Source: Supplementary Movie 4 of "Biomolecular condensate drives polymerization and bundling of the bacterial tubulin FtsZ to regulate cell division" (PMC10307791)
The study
The authors study how the Pom proteins of the rod-shaped bacterium Myxococcus xanthus act on FtsZ, the bacterial tubulin homolog that forms the division ring. PomY was already known to bind FtsZ directly and to be needed to bring it to the division site.

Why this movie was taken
It is a test-tube experiment with purified proteins, with no cells. 1 µM FtsZ labelled with Alexa 488 (A488-FtsZ) is mixed with 4 µM PomY fused to mCherry (PomY-mCh), 2% PEG8000 (a crowding agent that mimics the crowded cell interior) and 0.5 mM GTP, the nucleotide FtsZ needs to polymerize. Three panels show the same field: A488-FtsZ (green, left), PomY-mCh (magenta, middle) and the overlay (right; white where both signals are strong). Confocal images were taken close to the coverslip surface and gamma-corrected for visibility. The white box marks a region enlarged in a figure. The printed clock runs from 0.0 to 67.0 min, about 0.5 min per frame. Scale bars 5 µm.

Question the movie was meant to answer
How are FtsZ and PomY distributed when mixed with GTP, and does the shape or arrangement of either signal change over time?

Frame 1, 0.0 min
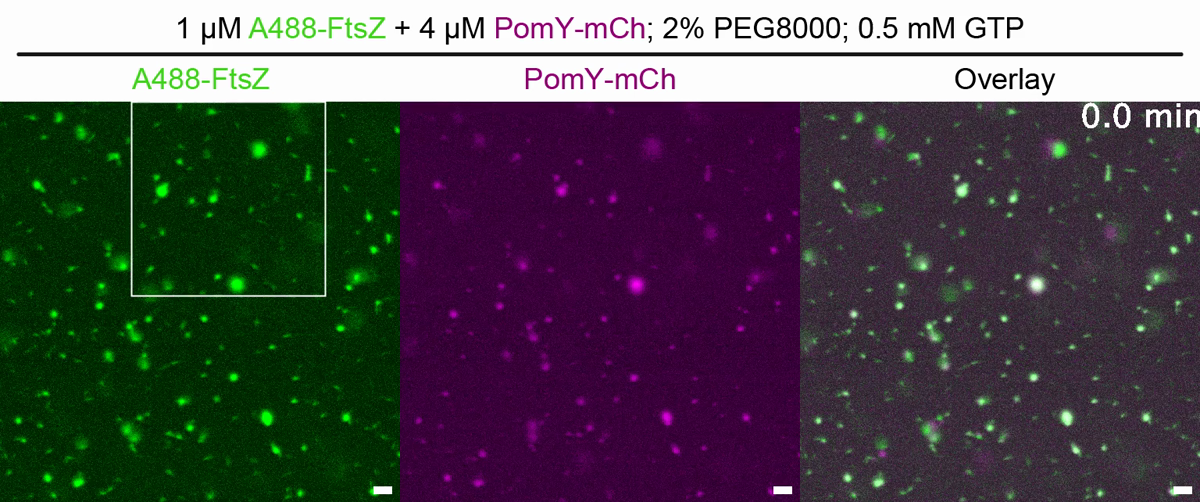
FtsZ, the tubulin homolog that builds the bacterial division ring, and PomY, which binds it and brings it to the division site in *Myxococcus xanthus*, are here mixed alone, without membrane or other cell-division proteins. In other work, GTP-bound FtsZ joins head to tail into protofilaments, hydrolyses its GTP as it assembles, and sheds GDP-bound subunits that must be recharged. Filaments therefore turn over while GTP lasts, and crowding agents such as PEG favour their sideways bundling. The experiment asks whether PomY alone can gather FtsZ and organize its polymers.

As the clock starts, PomY is already clustered into compact, mostly rounded bodies, up to a few micrometres across, above a dilute background. Their shape suggests condensates, probably liquid-like, though one frame cannot exclude solid aggregates. FtsZ is concentrated in most of them, as the white overlap shows, consistent with direct binding. FtsZ also forms short rods and streaks, some projecting from or lying beside the bodies and many with little detectable PomY; these are probably small filament bundles, since single protofilaments are too thin to resolve. Hazy bodies probably lie above the focal plane, still settling. No extended filament network is visible, so assembly appears to be at an early stage.

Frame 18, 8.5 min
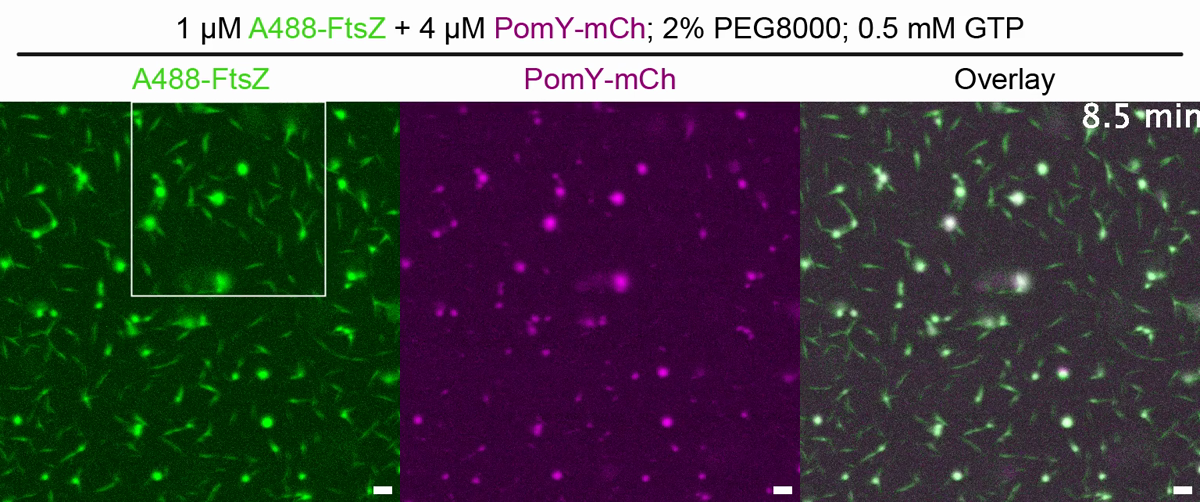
FtsZ is assembling into longer bundles. The short streaks seen at the start have become slender, often tapered rods, mostly about 3-4 µm long with the longest near 6 µm, and their total length near the coverslip has doubled to tripled. They lengthen gradually, most clearly from about 3 to 7 min. Single FtsZ protofilaments in other work are usually only a few hundred nanometres long, so each rod is probably many overlapping protofilaments held side by side. PomY could crosslink them, but crowding agents also favour bundling (PMC4835091), and this movie has no FtsZ-only comparison. Some of the added rods may have settled rather than formed here.

PomY stays mostly in compact bodies that hold FtsZ, and these behave like slow liquids. One lobed, elongated body becomes nearly round by about 3 to 4 min, as two fusing droplets would. Another body settles at about 2 min against a smaller one, and the pair gradually draws together. FtsZ stays inside both throughout. FtsZ bundles now project from several bodies. One body lands beside rods already lying there at about 5.5 min, and they then stick out of it, so capture explains some projections; nucleation may explain others. Free rods show that attachment to a large body is not required.

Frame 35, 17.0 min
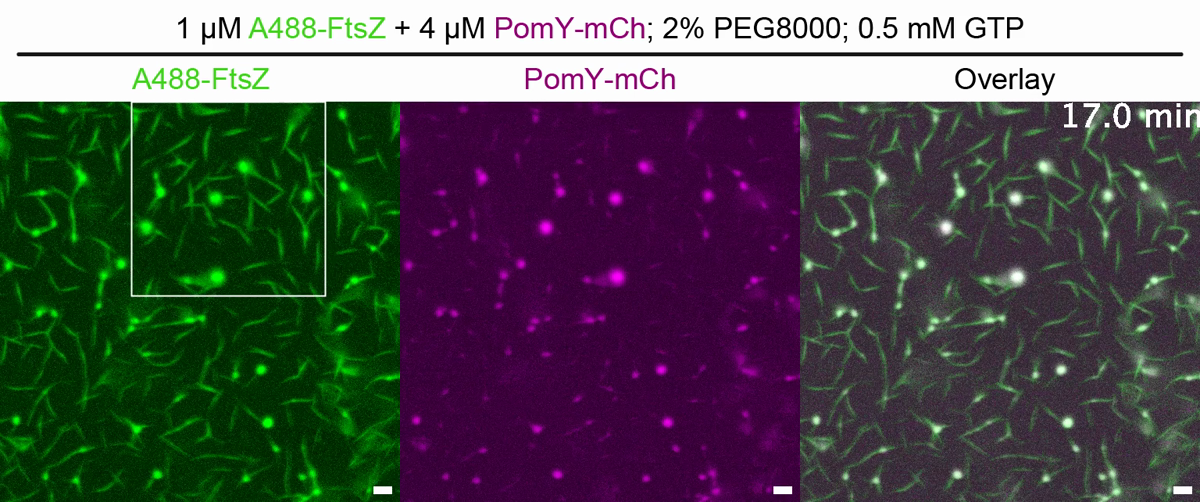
FtsZ is still in net assembly. Bundles that were separate short rods at 8.5 min lengthen and brighten more or less in place, and their total length about doubles, so growth, not only settling, must add to them. Neighbouring bundles now meet in V- and Y-shaped junctions and kinked chains, the start of a loose, discontinuous network. This could come from tips growing into each other, with PomY or PEG holding the contacts. There is no sign of net disassembly, so either GTP is not yet limiting or bundling slows subunit loss.

PomY remains mostly in rounded bodies that keep their FtsZ. The pair that touched at about 2 min has become one round body by about 12 min, so these are fluid condensates that fuse slowly. In a companion recording of PomY without FtsZ, in 4% PEG, touching droplets round up within about 20 s; FtsZ polymers inside the bodies may slow flow here, though the different PEG level could matter too. More bodies now carry projecting bundles, and some small ones sit at bundle ends or are joined by a bundle, consistent with condensates anchoring, capturing or seeding FtsZ polymers. Faint PomY streaks follow some bundles, as expected for a crosslinker. Diffuse FtsZ-rich material appearing from about 10 min on one side is probably larger assemblies arriving from solution above.

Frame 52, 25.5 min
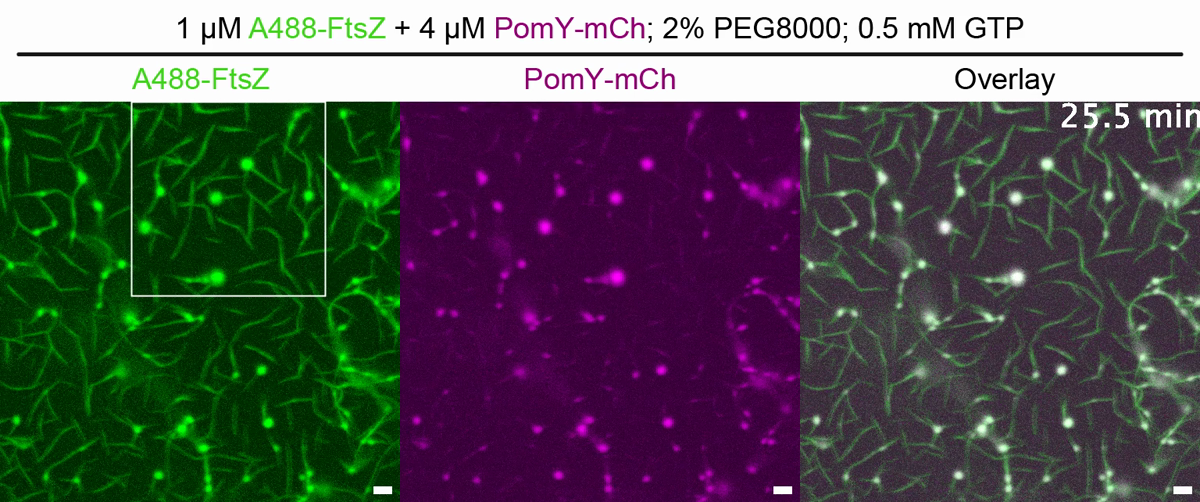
FtsZ bundles are still growing and now joining into longer, bent fibres. Beside the large tailed condensate, rods that were separate at 17 min have become one sinuous bundle by about 22 min, and it persists, so tips probably meet and anneal or overlap side by side. Most other rods lengthen modestly in place. Meanwhile the rounded condensates hold a little less FtsZ: since 8.5 min their FtsZ signal has dimmed by roughly a tenth on the gamma-adjusted scale, with no such change in PomY, while the bundles have brightened. Bundles therefore seem to be gaining FtsZ relative to condensates, as expected if they draw on that store. At a few GTP per FtsZ per minute, typical of other FtsZs, 1 µM protein would have used only part of the 0.5 mM supply.

A second type of assembly is now clear. Along one side, a large curved FtsZ bundle comes gradually into focus, carrying a continuous PomY trace with brighter beads, so PomY can decorate bundles strongly, not just faintly. A PomY- and FtsZ-rich cluster lower in the field sharpens the same way from about 21 to 24 min. Both probably formed in solution and settled. The original rounded bodies mostly stay put, without clear new fusion in this interval.

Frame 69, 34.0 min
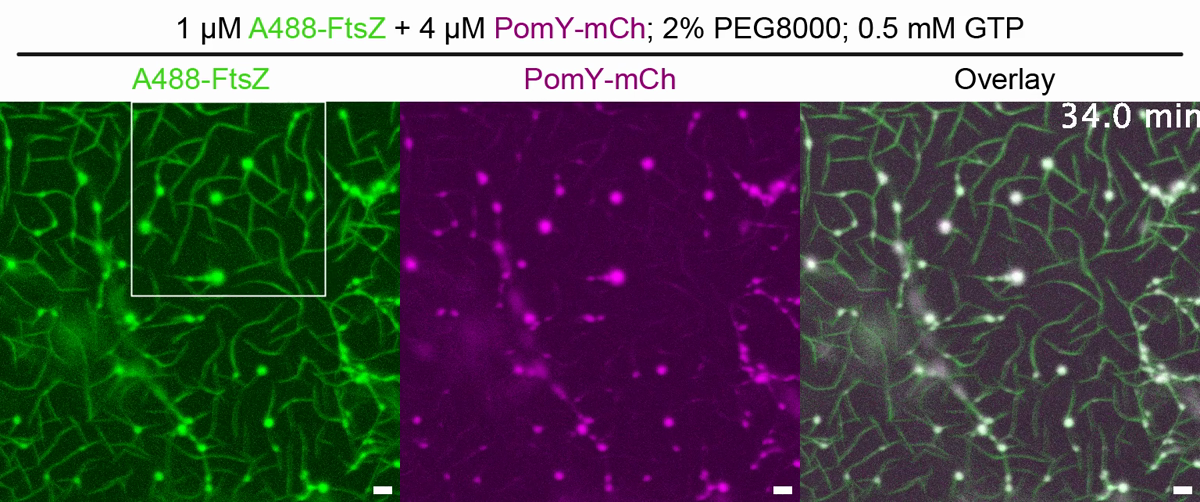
FtsZ assembly near the coverslip is now slow: most bundles keep their places and lengthen only modestly, closing gaps so that more touch end to end or at junctions, and their brightness has levelled off. Free FtsZ may be running low, or crowded contacts may limit growth. There is still no net loss of polymer.

The larger change is the arrival of composite assemblies from above. PomY beads that were partly separate now line up as a long chain, linked by hazy PomY-rich stretches and FtsZ bundles. The upper cluster sharpens into beads, and an FtsZ sheaf with little PomY comes into focus beside it from about 28 min. A hazy fan of fine FtsZ fibres with diffuse PomY is probably still settling.

The large curved bundle carries PomY mainly as distinct beads on its straighter side, while its arc keeps only a weak PomY trace. The beads sharpen where hazy PomY already lay, and FtsZ on the arc narrows to a finer line, so settling into focus explains the change better than PomY moving along the bundle. PomY may favour one stretch of FtsZ, or condensates may have attached there before the bundle settled. Despite contact through bundles, PomY bodies do not visibly merge in this interval.

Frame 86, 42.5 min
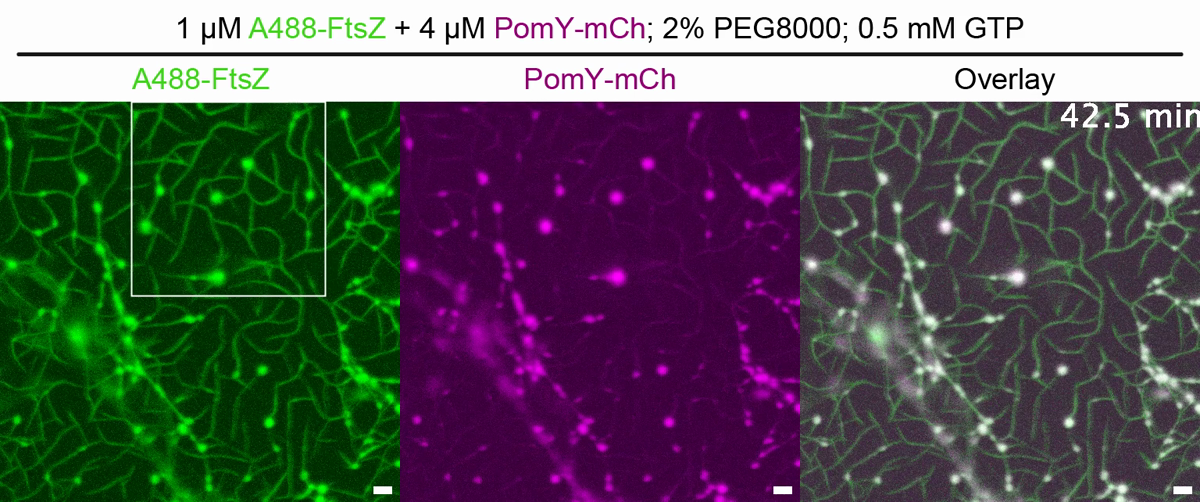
Large FtsZ-PomY assemblies keep arriving at the coverslip, while the bundles already there change only locally. A bundle running from one rounded condensate joins the tip of a neighbouring kinked bundle, and two other separate rods close into a bent fibre, so tips still find each other. Most other surface bundles keep the same paths and junctions, with no net shortening. Their brightness has stopped rising. That suggests assembly is close to a plateau, although subunits could still be exchanging unseen within steady bundles.

The hazy stretches in the long PomY chain sharpen, mainly from about 37 to 41 min, into a nearly straight FtsZ cable studded with PomY beads, some elongated along it. This gradual focusing in place fits settling better than new growth. The elongated beads suggest that PomY wets the bundle, as a liquid-like condensate could, and may hold its filaments together; neighbouring beads remain distinguishable so far.

The fan beside it gains a bright, still blurred FtsZ-rich core, with PomY more prominent around it, so the ratio of the two proteins varies within one assembly. A second PomY-rich strand, also carrying FtsZ, emerges below from about 39 min, and is probably still descending.

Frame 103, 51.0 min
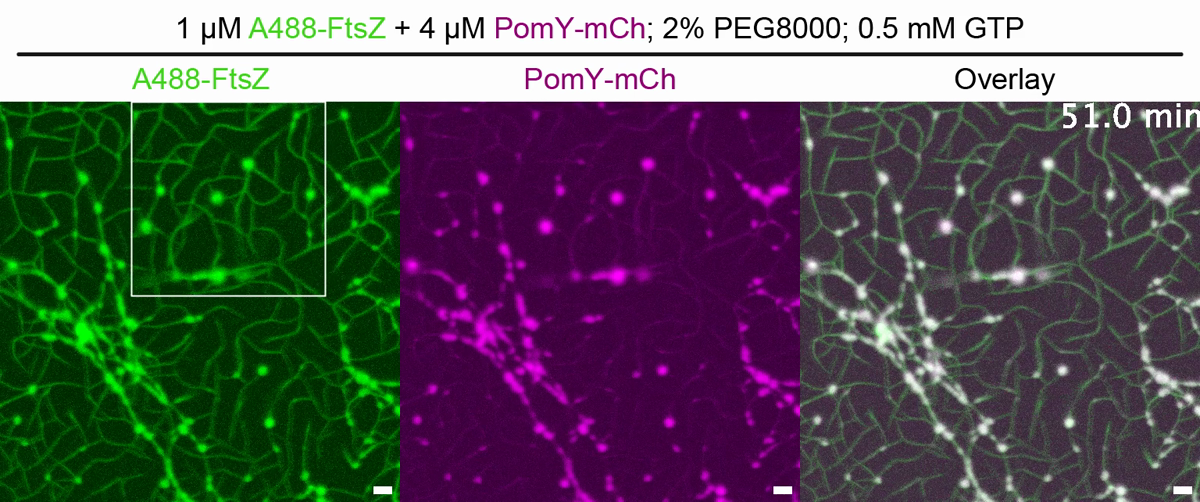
The hazy fan has settled into focus and proves to be a branched web of FtsZ bundles held together with PomY. Between about 44 and 48 min its blur resolves in place into several strands running alongside the earlier cable and meeting it at junctions. PomY that looked diffuse in the fan is now mostly beads and elongated patches on these strands and at many crossings. This fits PomY crosslinking bundles while its condensates wet them, though PEG could also help. The core stays relatively FtsZ-rich.

Some PomY beads fuse along FtsZ. On the large curved bundle, two neighbouring beads lose the gap between them by about 47 min and form one elongated body by 51 min, so condensates on FtsZ remain fluid, but slow.

The tailed condensate gains flanking FtsZ fibres and, from about 47 min, PomY-rich bodies in line with it; a faint FtsZ loop appears above from about 48 min. These are probably another assembly descending. Elsewhere the surface mesh persists but relaxes locally: the kinked bundle tied to a rounded condensate smooths into an arc, its bow falling from about 3 to under 2 µm. FtsZ on surface bundles has dimmed since about 38 min while PomY on them has not, probably dye bleaching, although slow subunit loss is possible.

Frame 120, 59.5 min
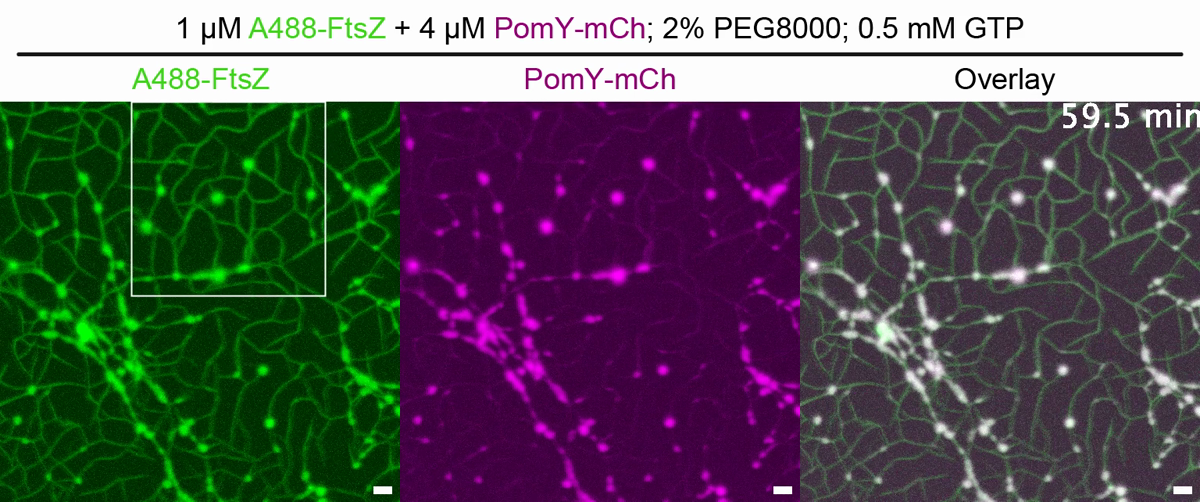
The last large assembly settles onto the coverslip and links FtsZ-PomY structures that had looked separate. Between 51 and about 55 min, the haze on one side of the tailed condensate resolves in place into a thin FtsZ bundle with PomY beads, running into the neighbouring cable and web. On its other side, the blurred sheaf resolves into a PomY-rich body with FtsZ bundles leading away. The faint loop above also sharpens into an arch of FtsZ bundles with weak PomY, and a small FtsZ loop is visible against the condensate itself. Simultaneous focusing along whole fibres supports descent rather than tip growth, so the link may have existed already, out of focus.

After about 56 min, little changes. Most bundles keep their paths and junctions, and most PomY beads stay distinct along shared bundles. Since a few beads have fused earlier, FtsZ probably slows or pins most of them rather than making fusion impossible. The FtsZ mesh keeps its extent, though its brightness declines slightly in bundles and condensates alike, probably through bleaching. At 5-8 GTP per FtsZ per minute, as measured for another FtsZ (PMC7721900), 1 µM would have used about 0.3-0.46 mM, so GTP may be getting short. FtsZ shows no return to the condensates, as happens in SlmA-FtsZ condensates when GTP runs out (PMC9974302).

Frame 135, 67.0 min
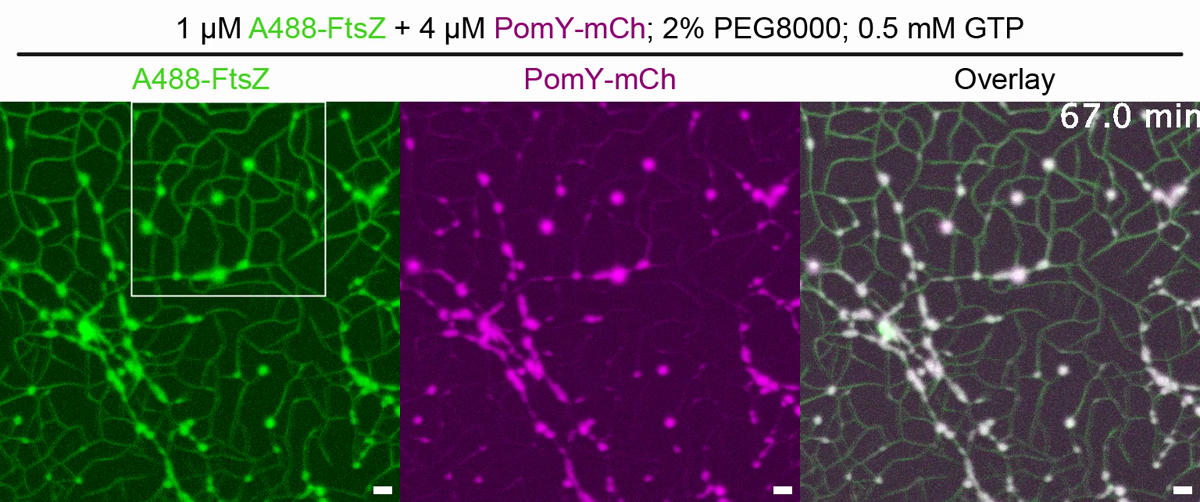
The FtsZ-PomY network has reached a near-steady arrangement. Between 59.5 and 67 min, most FtsZ bundles keep their paths and junctions, many of them closing into polygonal meshes, and no further large assembly settles into focus. What remains is slow relaxation: the bundle tied to a rounded condensate, kinked at 42.5 min, pulls from an arc into an almost straight line to its junction, its bow falling from about 2 to 1 µm. Bundles may straighten as their own stiffness releases the bend, or as attached neighbours pull them.

PomY still divides between rounded bodies, beads along the thick cables and faint traces on the thin surface bundles, without clear new fusion. Gamma correction prevents judging the true ratio between these pools from brightness.

Over the hour, FtsZ has gone from short rods to a connected network, while PomY has largely stayed condensed, fused now and then, and decorated it. This fits PomY concentrating and crosslinking FtsZ, though PEG's share needs an FtsZ-only control. The bundles outlast more than an hour after a single supply of GTP. Their FtsZ signal is somewhat dimmer than at its peak near 25-38 min while PomY is not, so bleaching and slow subunit loss remain to be separated, for example with photobleaching and GTPase measurements.

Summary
FtsZ polymerizes with GTP, and PomY binds it, so this mixture tests whether PomY can gather and organize FtsZ filaments without cells. At 0 min PomY is already in compact, mostly rounded bodies, nearly all of them enriched in FtsZ, beside short free FtsZ rods. The bodies are slow-flowing condensates: one lobed body becomes nearly round by 3 to 4 min, and two that touch at 2 min are one sphere by 12 min. By 8.5 min the FtsZ rods, probably bundles, are mostly 3-4 µm long and some project from condensates. By 17 min neighbouring bundles meet at junctions, and by about 22 min some have joined into bent fibres. Growth at the coverslip slows by 34 min; remaining gaps close and some bundles straighten, leaving a partly polygonal mesh by 67 min. From about 20 to 55 min, larger FtsZ cables studded with PomY beads come into focus, probably settling from solution. The mesh keeps its extent to the end, although FtsZ dims slightly after about 38 min, probably from bleaching.

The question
The movie clearly answers the descriptive question. FtsZ and PomY overlap in rounded bodies from 0 min, but FtsZ then extends far beyond them, as separate bundles at 17 min and a connected network by 34 to 67 min. From 8.5 to 25.5 min bundles brighten while FtsZ in stable condensates falls, so FtsZ shifts toward bundles. PomY changes less: it stays concentrated in rounded bodies that occasionally fuse, faintly follows thin bundles, and appears as beads and elongated patches along thick cables, clearest at 51 and 67 min. Part of this apparent rearrangement is settling into focus. The movie only partly addresses cause. Later work describes PomY condensates as nucleating FtsZ filaments that extend beyond them (PMC11725790), but here at least one condensate acquires its projections by landing beside existing rods. Separating seeding and crosslinking by PomY from the effects of PEG and GTP needs FtsZ-only, PomY-only and no-GTP controls.

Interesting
First, PomY condensates fuse, but slowly. Pairs here take minutes to become one, including two beads on a large bundle that merge by 47 to 51 min, while most beads on shared cables stay separate. In a companion recording of PomY alone, in 4% PEG, droplets round up within about 20 s. FtsZ polymers may stiffen or pin the condensates. The slowness is clear, the cause uncertain; droplet fusion with and without FtsZ at the same PEG level would test it.

Second, thin surface bundles carry little PomY while thick cables carry much, and the web's core is relatively FtsZ-rich. PomY may prefer thicker bundles, or PomY-rich assemblies may form thicker ones in solution. I am fairly confident of the contrast, though gamma correction prevents quantifying it. Raw z-stacks with PomY titration, plus electron microscopy, would help.

Third, FtsZ bundles persist for over an hour after one supply of GTP. At 5-8 GTP per FtsZ per minute, as measured for another FtsZ (PMC7721900), 1 µM would use about 0.35-0.52 mM by 67 min, near the whole supply. Bundling or PomY binding may slow hydrolysis or subunit loss, or this FtsZ may simply be slower. Persistence is certain, stabilization is not. GTPase assays, FtsZ photobleaching, and dilution or excess GDP would separate these.

